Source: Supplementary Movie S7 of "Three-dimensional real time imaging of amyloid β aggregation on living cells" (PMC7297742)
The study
The authors add amyloid β 42 (Aβ42) and a fluorescent quantum dot probe to cultured rat PC12 cells, a model neuron, and film Aβ42 and living cells together by confocal microscopy.

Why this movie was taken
It is part of the section on how Aβ42 relates to the condition of the cells. PC12 cells were incubated with 16 µM Aβ42 and 30 nM QDAβ (quantum dots linked to Aβ40, which are incorporated into Aβ42 aggregates). Red is the QDAβ signal. Green is most likely EGFP, transfected to show cell shape; the movie legend does not name it. Single panel: a 3D reconstruction of confocal z-stacks (1 µm steps) in a box with axes in µm, height 36 µm. Stacks were taken every 15 min; the printed clock (h:min:s) runs from 0:00:00 to 23:45:05. The file contains more frames than the stated interval needs, so some are repeated.

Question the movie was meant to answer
How do the Aβ42 signal and the cell's shape and condition change, if at all, over about a day, and where is the signal relative to the cell?

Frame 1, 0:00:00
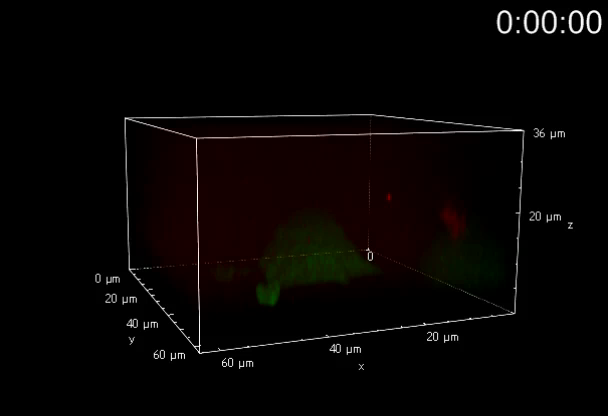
Two PC12 cells sit on the floor of the chamber in medium containing Aβ42, a peptide that passes from soluble monomers and small oligomers into fibrils once nuclei form. In other work, clustered ganglioside GM1 binds Aβ and is often reported to promote its assembly (PMC7558528), although in lipid vesicles GM1 slowed Aβ42 nucleation while cholesterol and sphingomyelin sped aggregation (PMC12824409); membrane composition therefore decides which way a cell surface acts. QDAβ joins growing aggregates, so a local rise in its signal reports where Aβ42 accumulates, though it cannot distinguish oligomers from fibrils. The cell label, probably EGFP, fills the cytoplasm and so outlines the cell; rounding, blebbing or loss of this signal would suggest stress or lysis. The experiment asks whether a day of aggregation alters the cells, and where the aggregates settle.

At the start, the central cell is a broad-based mound, consistent with an adherent, intact cell, with a brighter lobe near its foot that may be a protrusion or a fragment of a neighbour. Most QDAβ is still dispersed, giving only a faint haze through the medium. A small deposit already lies at the top of the dimmer second cell, which sits at the edge of the imaged volume, and a separate speck lies above the floor, away from any labelled cell. These are probably early aggregates or preformed clumps; the central cell carries almost none.

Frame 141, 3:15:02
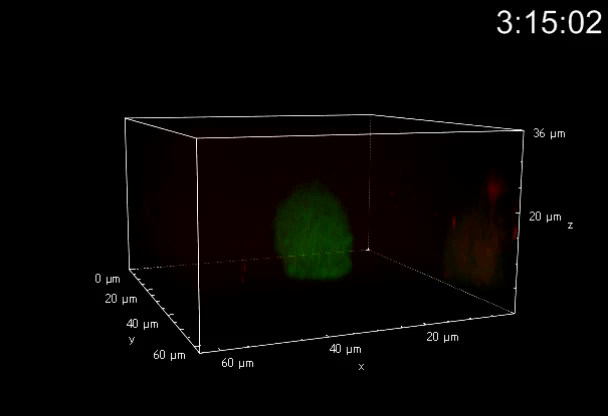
The central PC12 cell stays motile, then gives up its spread shape. It reaches low processes along the floor in both directions by about half an hour; the process facing the second cell is gone by 0:45, while those on the opposite side keep extending and withdrawing until about 2:30. The last foot goes between 3:00 and 3:15, leaving a tall, narrow-based dome. The foot lobe fades and returns within the first half hour and is gone by 1:45, which favours a protrusion over a neighbour's fragment. Actomyosin contraction and weakened adhesion probably drive the rounding. The cytoplasmic label becomes about half as bright again, which fits compaction and unbroken membrane rather than lysis, though rising expression could contribute.

Aβ42 toxicity is one possible cause, but this cell carries almost no QDAβ; ordinary PC12 motility or pre-mitotic rounding could look the same, and small oligomers could act unseen. The second cell keeps its apical deposit, which shifts and splits, and from about 2:00 it gains diffuse QDAβ, which covers the whole labelled body by 3:15. That suggests surface binding or uptake, which this view cannot separate. The haze in the medium falls by more than a third over these three hours, as expected if peptide is leaving solution for aggregates and surfaces.

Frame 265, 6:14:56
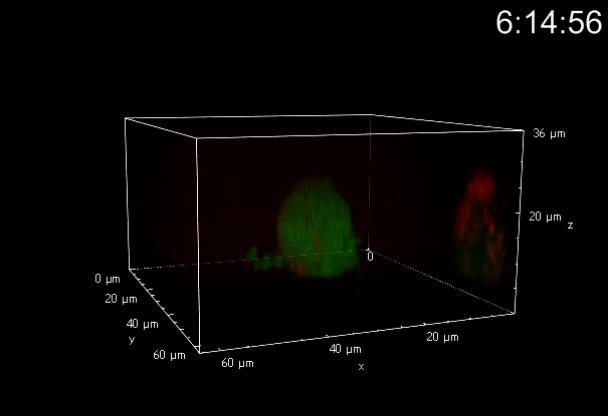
The second PC12 cell is becoming a site of lasting Aβ42 deposition, but its early deposits are unsteady. The apical deposit is missing at 3:30, returns, and is nearly absent again at 4:30. From 4:45 it re-forms as a cap, and from about 6:00 the load grows, so that by 6:15 QDAβ runs down the flanks as streaks around a core of dim cytoplasmic label. Loosely held aggregate that shifts or passes beyond the edge of the imaged volume would explain the gaps; firmer anchorage would explain the later persistence. The pattern favours growth on or near the plasma membrane, probably by addition of peptide and capture of floating aggregates, over filling of the cytoplasm. The diffuse QDAβ peaks near 4:15, sits to one side of the cell label at 4:45, has largely gone by 5:15 and returns faintly low on that side by 6:00. It may belong to an overlapping, unlabelled body rather than this cell.

The central cell has resumed probing the floor, extending and withdrawing low processes on alternate sides within half-hour steps. Its rounding was therefore reversible, with no division seen and no sign of lysis. It now carries a few QDAβ puncta near its base, clearest at 5:15. Why the two cells differ is unclear; membrane composition or cell health could contribute.

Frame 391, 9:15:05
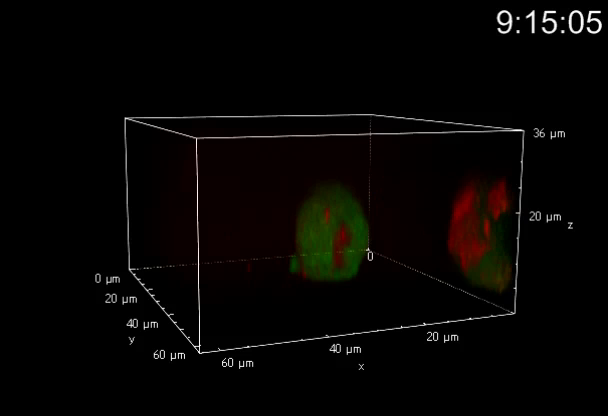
Aβ42 now accumulates on both PC12 cells. The central cell carries two QDAβ streaks by 6:30, and by 7:15 the lower one has become an elongated patch that persists. Both drift across the cell the same way, quickly until about 8:15 and then slowly, but the upper one travels about twice as far, so the sideways gap between them shrinks from roughly 5 µm to 1–2 µm. They are therefore probably anchored to the cell; turning of a rounded body, in which marks slow as they near the edge of view, would explain this, and uneven cortical flow could too. Internalised clusters remain possible.

This cell's processes become shorter and fewer, leaving it rounded with a small foot at 9:15. Its cytoplasmic label persists, so there is no sign of lysis; whether Aβ42 dampens its motility is unclear.

On the second cell, separate streaks give way to broad patches over the upper body and flank, with nearly three times the QDAβ area seen at 6:15. Growth and merging of deposits would explain this. Its dim cytoplasmic label begins to brighten from about 8:15, below the deposits. A bright clump lies away from both cells at 8:15 and a diffuse mass lies against the central cell at 8:30; each is gone one stack later, so mobile aggregates reach the cells without necessarily sticking.

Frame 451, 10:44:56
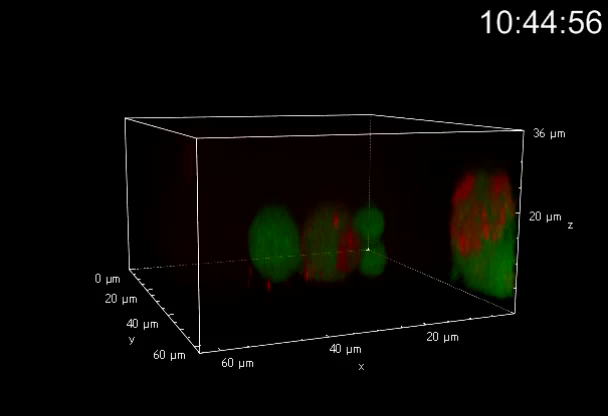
The central PC12 cell abruptly breaks into lobes, most likely apoptotic blebbing. Within one step, by 9:30, it throws out several unequal lobes, including a tall one above the floor. These then round up, leaving one large lobe and two small ones beside the parent body at 10:45. Contracting cortex tearing from the membrane and pushing cytoplasm into blebs would explain this, and the dimming of the central body as the lobes stay bright. The lobes retain the label, so their membranes are probably still sealed; whether they have detached is unclear. Their number and unequal sizes argue against division. Blebbing alone need not be final: stressed neuronal cell lines recovered from it when the stressor was removed (PMC10329692).

QDAβ streaks stay on the central body while the lobes are almost free of it, so Aβ42 remains with its original anchorage. Blebbing follows Aβ42 accumulation here, but the second cell carries more QDAβ without fragmenting, so visible load alone does not predict collapse. That cell's cytoplasmic label keeps brightening, doubling between 9:15 and 10:45 beneath deposits that now change little. Rising expression, redistribution or a labelled neighbour moving in could explain this.

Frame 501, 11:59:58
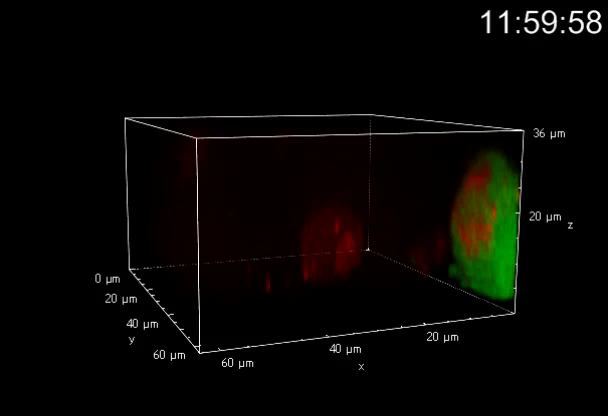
The central PC12 cell now loses its membrane integrity, probably passing from apoptotic blebbing into secondary necrosis. Its large lobe swells to roughly 1.3 times its width by 11:30 while its cytoplasmic label dims, as expected if failing ion pumps let water in. The lower small lobe shrinks and fades almost to nothing by 11:30. Between 11:30 and 11:45 the label vanishes from the body, large lobe and remaining small lobe together. Such a shared loss favours rupture or leakage of a still-connected cytoplasm over bleaching, since the second cell stays bright.

QDAβ keeps its streaks and a diffuse outline on the central remnant but leaves none where the lobes were. The aggregates therefore outlast the cell. The diffuse signal strengthens in the step that removes the label; peptide entering the permeable remnant could do this, as could loss of label that had hidden it.

The second cell's label brightens further and reaches higher, covering the outer part of its QDAβ so that one flank stands out. Rising expression, cell rotation or a labelled neighbour moving in could explain this. That heavy deposit still shows no accompanying lysis.

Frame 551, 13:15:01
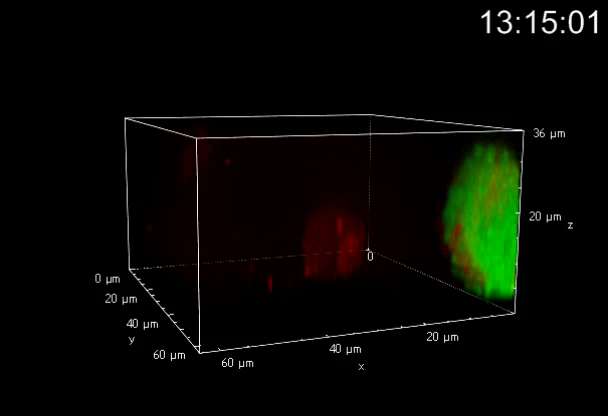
The second PC12 cell is shifting its Aβ42 without losing it, probably by turning, which shows that it remains mechanically active under a heavy load. A compact upper QDAβ patch drops by about 5 µm at 12:15, holds, then descends again from 13:00 to merge with a lower patch that has drawn into a crescent along one flank. Over the same hour a second, broad and streaky tract of QDAβ spreads over the upper body from the opposite edge, largely masked by the much stronger cytoplasmic label. Total QDAβ on the cell stays nearly constant, so nothing indicates clearance. One patch slipping toward the edge as another comes into view fits rotation of the cell body; actin-driven surface flow, as in the capping of cross-linked ligands on lymphocytes, remains possible. The cell also rises, peaking near 12:45, and its label brightens by half or more, with no sign of lysis.

A faint QDAβ-bearing body near the floor comes into contact with this cell by 12:30 and is indistinct by 13:15; capture, or the cell moving over it, is possible.

The dead central remnant keeps its streaks nearly fixed. Their earlier drift therefore probably depended on the living cell.

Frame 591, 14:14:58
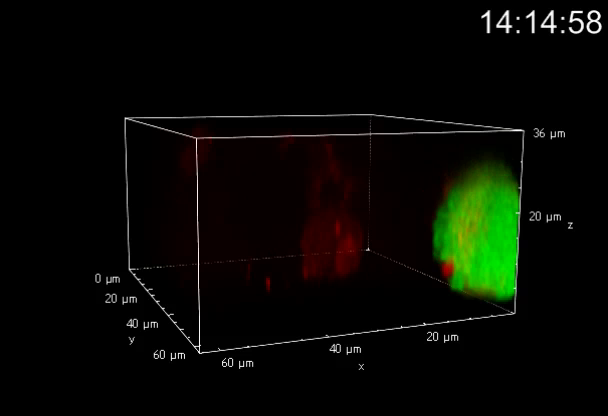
The second PC12 cell keeps its Aβ42 in a broad, streaky tract over the upper body and an arc along its lower margin, and adds one compact clump at the flank. The clump appears at 14:00 and sits about 3–4 µm lower at 14:15; the tract shifts downward and outward in the same step. Such a shared shift favours turning or settling of the whole cell body over a local sweep of surface aggregate, and the clump may be material brought into view or a new aggregate landing. It holds only about an eighth of the cell's QDAβ, so the load has not gathered into it.

Meanwhile this cell drops several micrometres from its full height and bulges sideways, probably relaxing or settling, with bright cytoplasmic label and no lysis. The tract overlies or underlies bright cytoplasmic label, which fits some uptake, but Aβ42 in front of or behind the cell would look the same in projection.

A faint, lacy QDAβ-bearing mass appears above the dead remnant only at 14:15, probably drifting aggregate or unlabelled cell debris. The remnant itself keeps its streaks, consistent with an inert scaffold for Aβ42.

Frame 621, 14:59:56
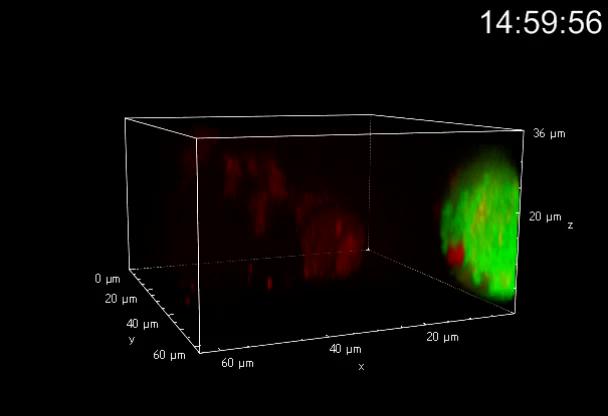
The second PC12 cell appears to turn back, carrying its Aβ42 with it. The compact QDAβ clump stays through every step, grows wider and rises by about 2 µm while moving inward over the flank. The broad tract across the upper body shifts upward and inward too, by 3–4 µm. Deposits several micrometres apart moving the same way fit rocking or reshaping of the whole cell body better than flow drawing them together. The cell's lower side margin also draws inward. The clump still holds only about one seventh of the cell's QDAβ; capture of more aggregate, local compaction or a better view of it could explain its growth. Cell label lies on both sides of it by 15:00, which could mean engulfment, but a clump on the near surface would look the same. There is no lysis.

The lacy QDAβ mass shifts sideways by 14:30, descends by 14:45 and then nearly stops well above the floor. It is probably an aggregate network that has caught on the dead remnant or on an unlabelled cell; free sedimentation should have continued. The remnant keeps its streaks, still acting as an inert scaffold.

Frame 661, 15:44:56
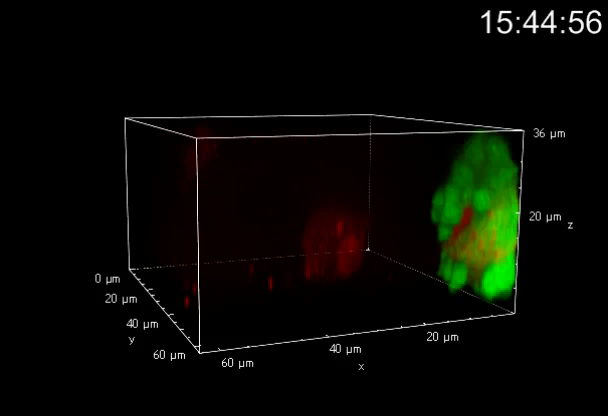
The second PC12 cell now fragments into blebs too, most likely entering apoptosis about six hours after the central cell. Its flank turns knobbly by 15:15, small lobes push out there by 15:30, and by 15:45 rounded lobes cover its top, side and base and reach the top of the imaged volume. Contracting cortex detaching from the membrane would drive cytoplasm outward like this. The lobes hold their label, so they are probably still sealed, while the core between them dims.

QDAβ again stays with the core: the clump and the streaky tract that crossed the upper body now lie together as one broad patch over it, ending in an oblique streak between nearly QDAβ-free lobes. A core shrinking as cytoplasm leaves it could draw them together. This cell's earlier survival therefore looks like a delay rather than lasting resistance, although it still keeps its label. Blebbing in both cells after Aβ42 loading fits toxicity, but the very different delays, and possible imaging stress, leave cause open.

The lacy QDAβ mass rises by 15:30 and is gone by 15:45, so it was not firmly caught as I suggested; currents or an unlabelled cell may have carried it. The dead remnant is unchanged.

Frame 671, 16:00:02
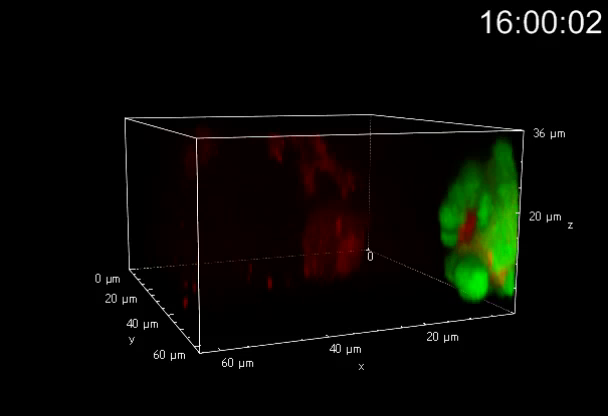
The second PC12 cell's blebs are still being remodelled, so its cortex is probably still contractile and apoptosis is continuing rather than ending in lysis. Within one step the dome of upper lobes collapses, and a gap opens between the outer lobes and a taller column of cytoplasm. A smooth, bright, spherical bleb about 6 µm wide now stands at the base where smaller lobes had been. Pressure driving cytoplasm into one weak spot, fusion of neighbouring blebs, or a lobe swinging around could each produce it. Its strong cytoplasmic label argues against leakage so far.

The broad QDAβ patch on the core is reduced to a short, thick streak at the junction between lobes and a strand in the cleft beside the new bleb. Rearranging lobes probably hide some of the bound Aβ42 and expose the rest; rapid loss or new deposition is less likely.

A lacy QDAβ mass again hangs above the unchanged dead remnant. If it is the same one, it had drifted out of the imaged volume, which favours loose, mobile aggregate.

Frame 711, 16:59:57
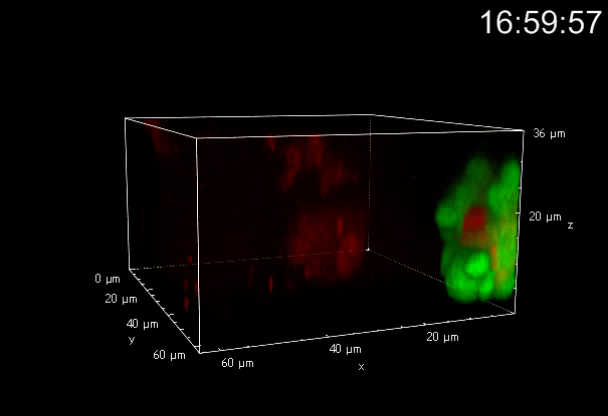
The second PC12 cell keeps blebbing without lysing, so its cortex is probably still contracting on ATP behind a sealed membrane. The large basal bleb gives way to unequal lobes by 16:15, a bright sphere stands there again at 16:30, and by 17:00 several smaller lobes carry one bright bleb. In other cells blebs can grow and retract within minutes, so these are probably successive blebs or shifting lobes rather than one bleb followed through time. The top draws down by several micrometres after a knobbed projection at 16:15 disappears, and the cytoplasmic label stays strong. The central cell lost its label just over two hours after blebbing began; this cell is approaching that interval.

QDAβ stays in the cleft between lobes but broadens from a streak to a compact block, with fainter signal below. Gathering of bound Aβ42 or better exposure of it could explain this more simply than rapid new growth.

The dead remnant keeps its streaks while its diffuse QDAβ outline widens by 17:00, perhaps from loose aggregate settling on or behind it; the lacy mass above keeps changing shape.

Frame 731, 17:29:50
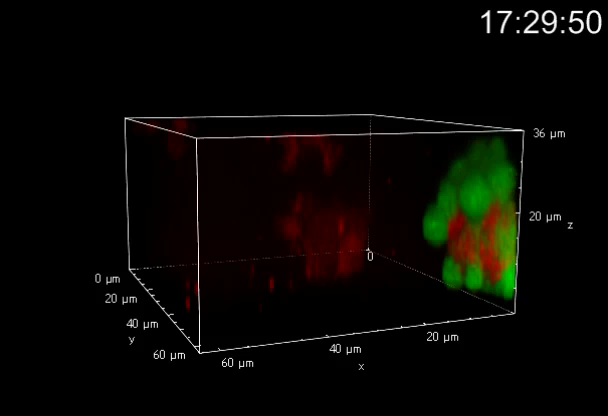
The second PC12 cell is still redistributing its cytoplasm among blebs, and this now uncovers an Aβ42-laden core. At 17:15 a broad basal lobe replaces the bright bleb and its neighbours; by 17:30 only small lobes remain there, while rounded lobes crowd the upper body and its top rises several micrometres. Cortical contraction driving cytoplasm upward would fit, though the whole cell may also have turned.

The QDAβ block becomes an oblique streak reaching toward the base, then within one step two broad, streaky tracts over the core, mixed with dim cytoplasmic label. Exposure by departing lobes explains such rapid spread better than new deposition, although peptide entering a damaged core is possible. The lobes remain nearly QDAβ-free, suggesting that new bleb membrane carries little of the bound aggregate. They look more evenly labelled but not emptied, so lysis is not evident about two hours after blebbing began.

The dead remnant keeps its streaks and gains faint QDAβ at one side, perhaps settling aggregate, while the lacy mass shrinks toward the top.

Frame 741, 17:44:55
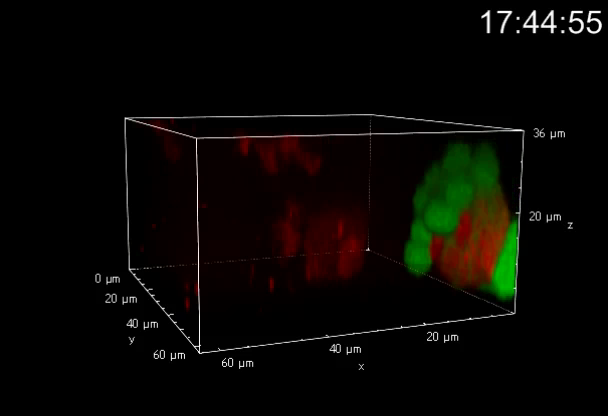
The second PC12 cell appears to tip or roll over, showing more of its Aβ42-laden core. Two large lobes and the QDAβ patches beside them seem to shift several micrometres together, sideways and toward the floor, while the two small basal lobes disappear from view. Such a shared shift favours turning of the whole body, perhaps as its adhesions fail, over separate bleb movements.

The core now carries fine, diffuse QDAβ mixed with weak cytoplasmic label, resembling the dead central remnant. Peptide entering a permeable core is therefore more plausible, although surface aggregate turned into view would look similar. The lobes dim slightly but keep their label, so there is no wholesale lysis; if the core is leaking, they are probably sealed off from it.

A much brighter wedge of cell label, sharply bounded from the core at the edge of the imaged volume, could be a labelled neighbour, as suspected earlier, or a bleb of this cell.

The dead remnant keeps its streaks while the lacy mass spreads sideways above it, still behaving as loose aggregate.

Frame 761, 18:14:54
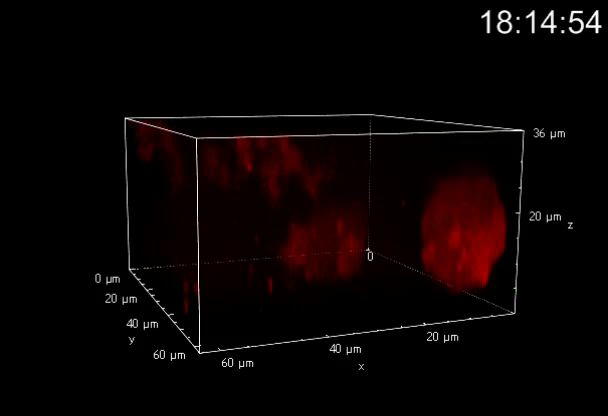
The second PC12 cell has probably lysed, completing the path from blebbing to secondary necrosis seen in the central cell. By 18:00 its upper lobes narrow and dim while its basal lobe swells and rounds, as expected if water enters through failing ion control. By 18:15 all cytoplasmic label has gone, about two and a half hours after blebbing began, a delay close to the central cell's.

The bright wedge vanishes in the same step, so it was more likely a bleb of this cell than the labelled neighbour I suggested. Failed detection of the label cannot be excluded, since no labelled cell remains for comparison.

QDAβ now reveals a rounded body with diffuse signal throughout and the two compact patches still in place. Peptide binding inside a permeable corpse would explain the diffuse rise, although loss of the overlying label also exposes more of the core. The former outer lobes and wedge leave almost no QDAβ.

The older remnant keeps its streaks, and loose aggregate above it spreads.

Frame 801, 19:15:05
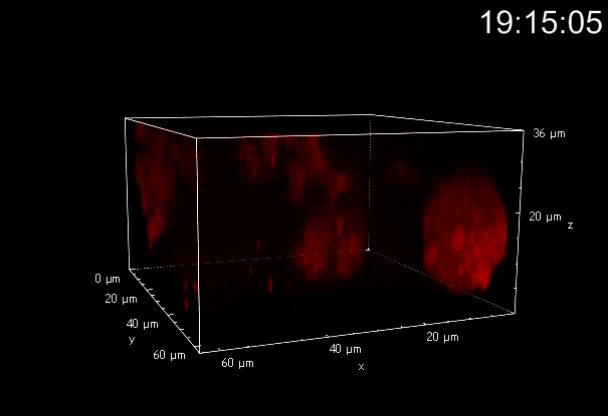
Both PC12 cells now persist as inert corpses. No cytoplasmic label returns in four further stacks, which supports lysis of the second cell over a brief detection failure. Its body keeps its size and rounded shape, with the brightest Aβ42 still in the lower part, as expected once no working cortex moves bound aggregate. Its diffuse QDAβ does not clearly rise further, so peptide entry either saturated quickly or contributed less to the earlier jump than exposure of the core.

The older remnant keeps its streaks but loses diffuse signal from its outer side and looks rounder by 18:45, which fits loosely settled aggregate drifting away.

Loose Aβ42 remains mobile. At the far side, a lacy curtain extends several micrometres lower and becomes denser by 19:15, while a faint mass near the floor at 19:00 is gone one stack later. Above the older remnant, another clump hangs closer to its top by 19:15. Sedimentation and currents probably move this network; an unlabelled cell carrying it remains possible.

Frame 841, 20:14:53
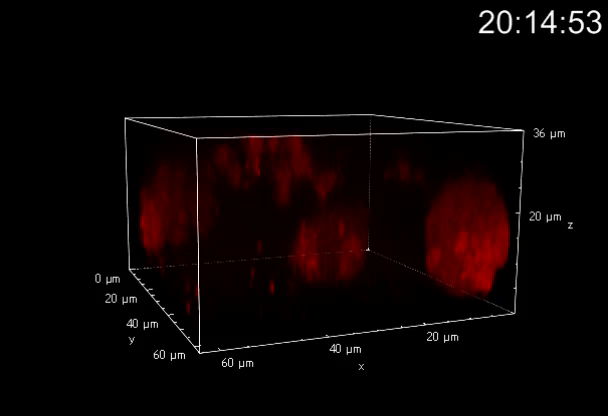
Loose Aβ42 keeps rearranging around two inert PC12 corpses, and part of it may be carried by a cell that was never labelled. The lacy QDAβ curtain at the far side thins by 19:30. By 19:45 a rounded body, roughly cell-sized, hangs in its place, brighter along its outer margin and no longer reaching the top of the imaged volume. It stays at about the same height through 20:15. An unlabelled cell or corpse coated with Aβ42, drifting in or tumbling, would explain this size and outline; an aggregate network folding up as it sinks could look similar. My reading of the curtain as purely loose aggregate is therefore less secure.

The second cell's corpse keeps its rounded shape and dense lower deposits, which lose a little contrast. The older remnant keeps its QDAβ streaks, while the clump above it shifts sideways by a few micrometres without clearly joining it. No cytoplasmic label returns, as lysis predicts, and neither corpse clearly gains Aβ42, so further deposition there is slow or near saturation.

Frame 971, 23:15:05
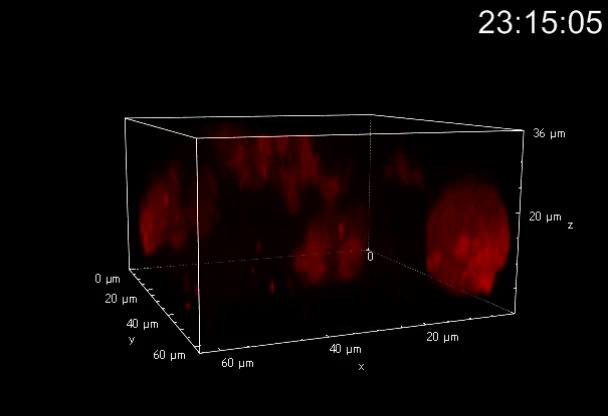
The system is close to rest: two lysed PC12 cells persist as Aβ42-bearing corpses while the surrounding aggregate becomes much less mobile. The lacy QDAβ mass above the older remnant, which earlier changed shape between stacks, now keeps the same hanging prongs for three hours and descends only a micrometre or two. Its strands have probably become linked, or caught on unlabelled material, into a larger network; calmer medium could also explain this.

The far-side body becomes narrower and notched by 20:45, then keeps that lobed form, with a small bright spot from about 21:30. This irregular outline weakens my suggestion of a rounded, coated cell and fits folded aggregate or a collapsed corpse at least as well.

The second cell's corpse keeps its size and dense lower deposits. The older remnant's streaks soften on one side, perhaps through slow loosening or slight turning. No cytoplasmic label returns and neither corpse clearly gains QDAβ, so net deposition there has probably reached a plateau.

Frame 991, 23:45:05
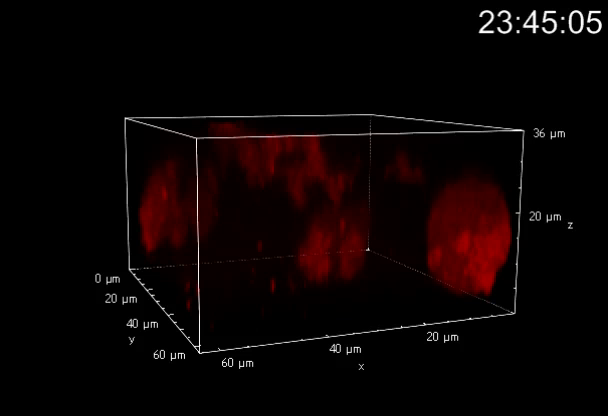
The system stays at rest at the end of the recording: two lysed PC12 cells persist as Aβ42-bearing corpses beneath a nearly stationary aggregate network. The second cell's corpse keeps its rounded form and dense lower deposits, the older remnant keeps its paired QDAβ patches, and small QDAβ specks near the floor hold their places, probably stuck to the dish. The hanging network keeps its prongs. It rises by about a micrometre and both corpses by about half that. Shifts of this size also occur between other late stacks, so they probably reflect sample drift or slight flexing of loosely held material, and the slight descent I noted earlier may not have been sedimentation.

Over the day, Aβ42 gathered mainly on the cell bodies, both cells blebbed and lost their cytoplasmic label, and QDAβ remained on the corpses. Aggregates therefore outlast the cells they bind. Deposition preceded both deaths, which fits toxicity, but the heavier visible load belonged to the cell that died later. Without untreated cells here, oligomer toxicity, imaging stress and poor prior health cannot be separated.

